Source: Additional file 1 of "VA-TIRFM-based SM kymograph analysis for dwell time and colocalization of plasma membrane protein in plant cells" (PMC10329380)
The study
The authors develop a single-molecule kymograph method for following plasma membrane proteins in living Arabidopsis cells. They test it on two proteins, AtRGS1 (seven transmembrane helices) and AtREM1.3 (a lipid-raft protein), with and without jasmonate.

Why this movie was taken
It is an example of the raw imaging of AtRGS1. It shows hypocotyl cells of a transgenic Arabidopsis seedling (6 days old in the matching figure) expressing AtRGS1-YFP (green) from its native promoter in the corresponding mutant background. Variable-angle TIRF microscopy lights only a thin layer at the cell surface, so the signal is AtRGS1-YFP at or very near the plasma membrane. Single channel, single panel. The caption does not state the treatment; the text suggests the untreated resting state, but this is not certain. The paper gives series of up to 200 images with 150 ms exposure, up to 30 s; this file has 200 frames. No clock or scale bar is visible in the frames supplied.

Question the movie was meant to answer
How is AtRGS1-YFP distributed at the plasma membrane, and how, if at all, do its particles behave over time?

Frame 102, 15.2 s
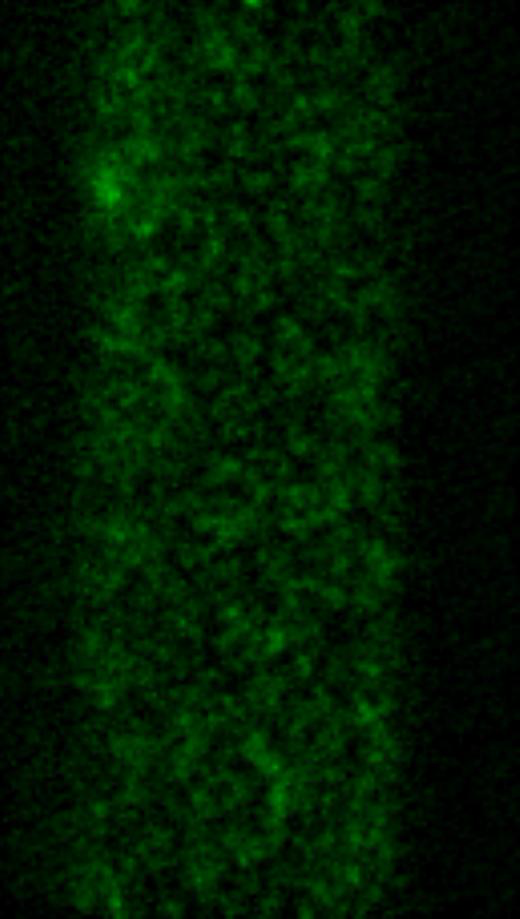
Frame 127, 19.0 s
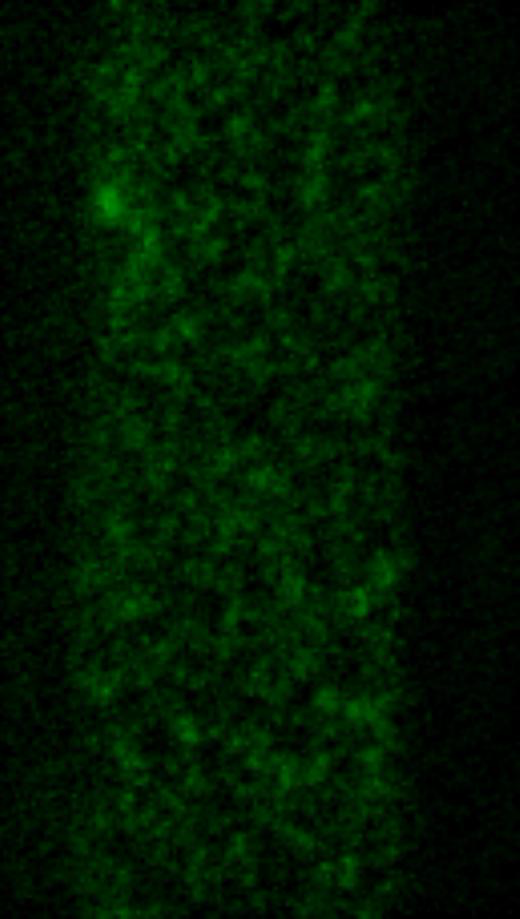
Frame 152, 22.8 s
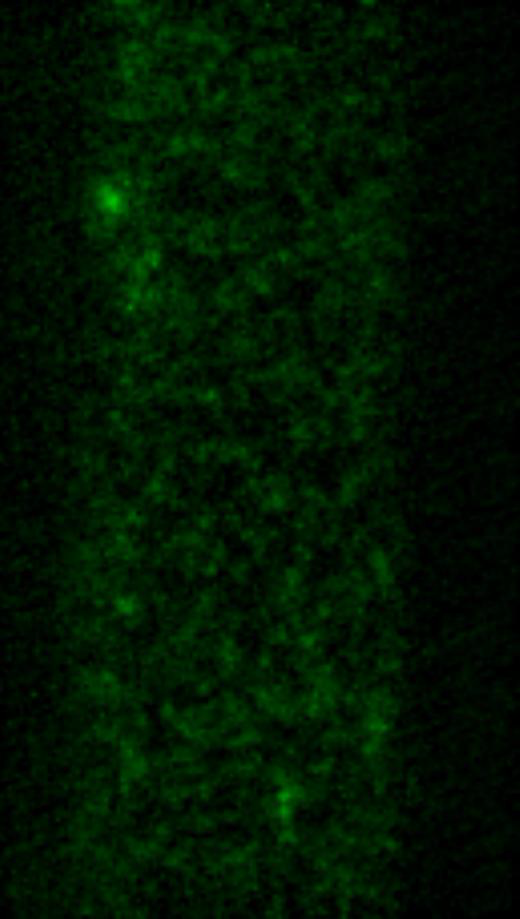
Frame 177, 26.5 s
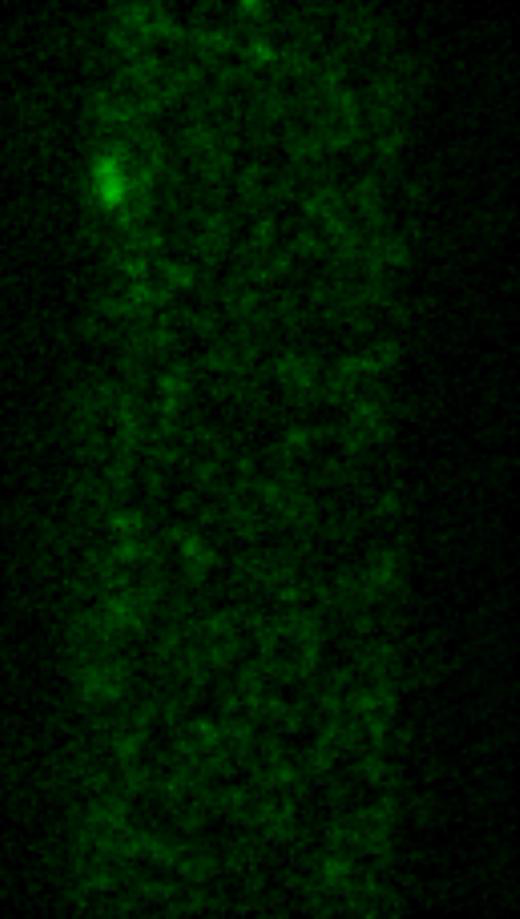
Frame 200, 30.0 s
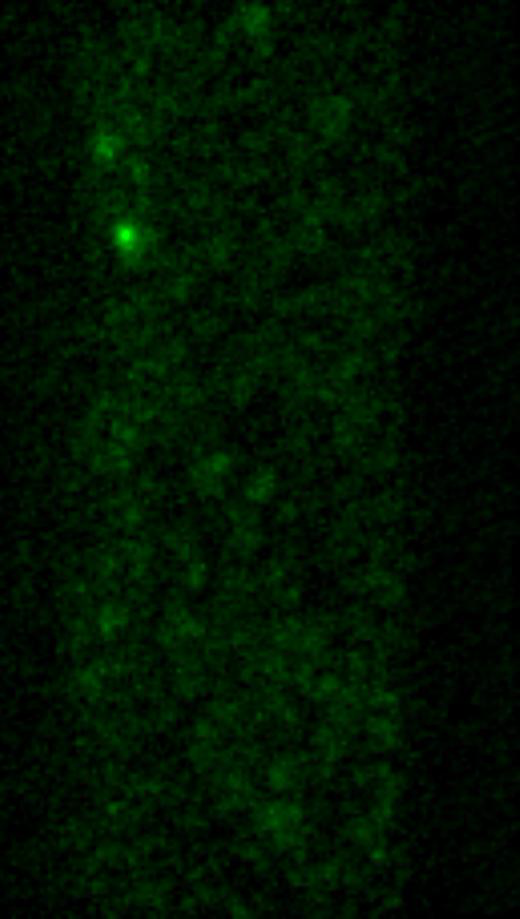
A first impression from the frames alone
One long-held AtRGS1 focus stretches, splits into two bodies and moves apart in opposite directions. Seen: the focus holds nearly one site for many seconds, elongates along the cell axis from about 25.2 s, shows two lobes at 26.5 s and two separate bodies from about 27.1 s. The mid-cell-side body travels on to 30.0 s, while the other first shifts the opposite way and then nearly stops. Known: AtRGS1 can be internalized to endosomes, which move on the plant cytoskeleton. Inference: this is either fission of one AtRGS1-bearing compartment or two docked carriers released together after a long pause. A 30 s surface-lifetime movie that catches a tether-then-depart event is unusual, and a dwell-time kymograph would score it as loss from the membrane.

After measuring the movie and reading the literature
Fluorescent compartment under a plant cell membrane splits
In one Arabidopsis hypocotyl cell (1 event), a bright spot carrying the membrane protein AtRGS1-YFP brightens, stretches and separates into two spots that move apart over about 4 seconds, an event already visible, without comment, as a forked trace in the paper's own Fig. 3D.

This is 1 event in 1 cell of 1 AtRGS1 movie. No endosome marker, cytoskeletal marker, inhibitor or unlabelled control exists here, so compartment identity, fission and mechanism are untested. The one available test of fission, conservation of summed intensity, failed: it rose by 30-50% while the membrane bleached.

What is seen is clear. Near the left flank an AtRGS1-YFP focus brightens at about frame 165, stretches along the cell axis, and resolves into two bodies by about frame 179. Their separation grows from 20 to 89 px. The upper body runs first and nearly stops; the lower runs fastest about 12 frames later and brightens as it goes. Global drift is under 1 px and two other foci do not share the movement.

The first reader's 'held at one place' needs correcting: the centre crept 18 px and largely back. Its earlier shape hints at two parts. In 6 of 8 windows at frames 95-142 it was more elongated than every injected single spot. But two windows failed, four passed narrowly, and in 0 of 4 windows at frames 143-166 did it exceed the controls. The separated lower body could also look elongated while moving. I therefore lean only slightly towards two neighbours parting over fission of one body; a carrier arriving from depth is also possible, given the jump in brightness.

An intracellular, endosome- or TGN-like identity is inferred from directed runs and from signal that held while the membrane bleached. Autofluorescence is not excluded. Similar moving spots of PHOT1-GFP were read as endosomes, and splitting of Arabidopsis TGN is published.

The source paper does not describe the event, but it plots it. In Fig. 3D (untreated) a trace begins at the equivalent of frame 95 and forks at 179, against 95 and 177 in the movie; the fading of a bright pair (59 v 60) and a single-frame hot pixel (about 141 v 145) also match. Positions agree for 4 of 4 landmarks within 6 px under one calibration; a first, ill-conditioned one missed two landmarks by 66-75 px. The movie is very probably a crop of that control recording. The fork is in none of the 3 boxed traces, and trajectory tracking used the first 100 frames, so the worry that it was scored as loss from the membrane has no support, though the 30 dwell traces are not listed.

What remains is a measured description of one split that the authors had already drawn.

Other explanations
1) True fission of one compartment (about 34% overall, part of the 75%). For: compact in 0-of-4 windows beyond single spots just before stretching; similar lobes (about 105 each) at 181-187. Against: summed intensity not conserved; possible earlier two-part shape.
2) Parting of two adjoining compartments (about 41%, part of the 75%): for and against as above.
3) A second carrier arriving from depth about frame 163-167 and leaving (10%). For: summed amplitude jumps from 167 to 248 just before stretching. Against: no lateral approach track, but arrival along z would leave none; not excluded.
4) Two membrane clusters drifting apart (8%). For: same lit layer. Against: directed runs, little net signal loss.
5) Autofluorescent organelle (5%): single channel, no unlabelled control; slow fading is compatible.
6) Drift, splice or saturation (under 2%): checks speak against; left-edge wander of up to 18 px is noisy and too small for 89 px.
Simultaneous release from a tether is not supported: the pause was imperfect and the fastest runs were 12 frames apart.

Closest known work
Nearest opened: PMC10329380 (source, read): same event as a fork in Fig. 3D, uncommented. PMC7997971 (opened by keyword): Arabidopsis root TGN detaches a part as a Golgi-released TGN, which later splits into small structures; same kind, but marked, 3D multicolour, root, not AtRGS1. PMC3219692 (opened by keyword): VA-TIRFM of laterally moving PHOT1-GFP read as endosomes near the membrane; no split in passages seen. PMC6695760 (opened by keyword): JA-induced AtRGS1 endocytosis with VA-TIRFM; no passage on splitting returned. PMC5401915 (opened by keyword, no match); PMC7084554 (opened by keyword; Flot1 tracking, no splitting passage seen). PMC5506085 and PMC6747245: abstracts only. LEFT AS NEW: only a description, with measurements, of a split the authors plotted but did not mention.

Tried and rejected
Intensity conservation as a fission test: came out non-conserved, cannot decide. Early two-part structure as proven: downgraded after a check (6 of 8 windows, 4 by small margins). Free two-Gaussian fits before frame 95: unstable, no claim made. First landmark calibration to Fig. 3D: failed for 2 points, reported. REM1.3 tracker: not validated, not used. Drift, duplicate frames, saturation: rejected as causes.

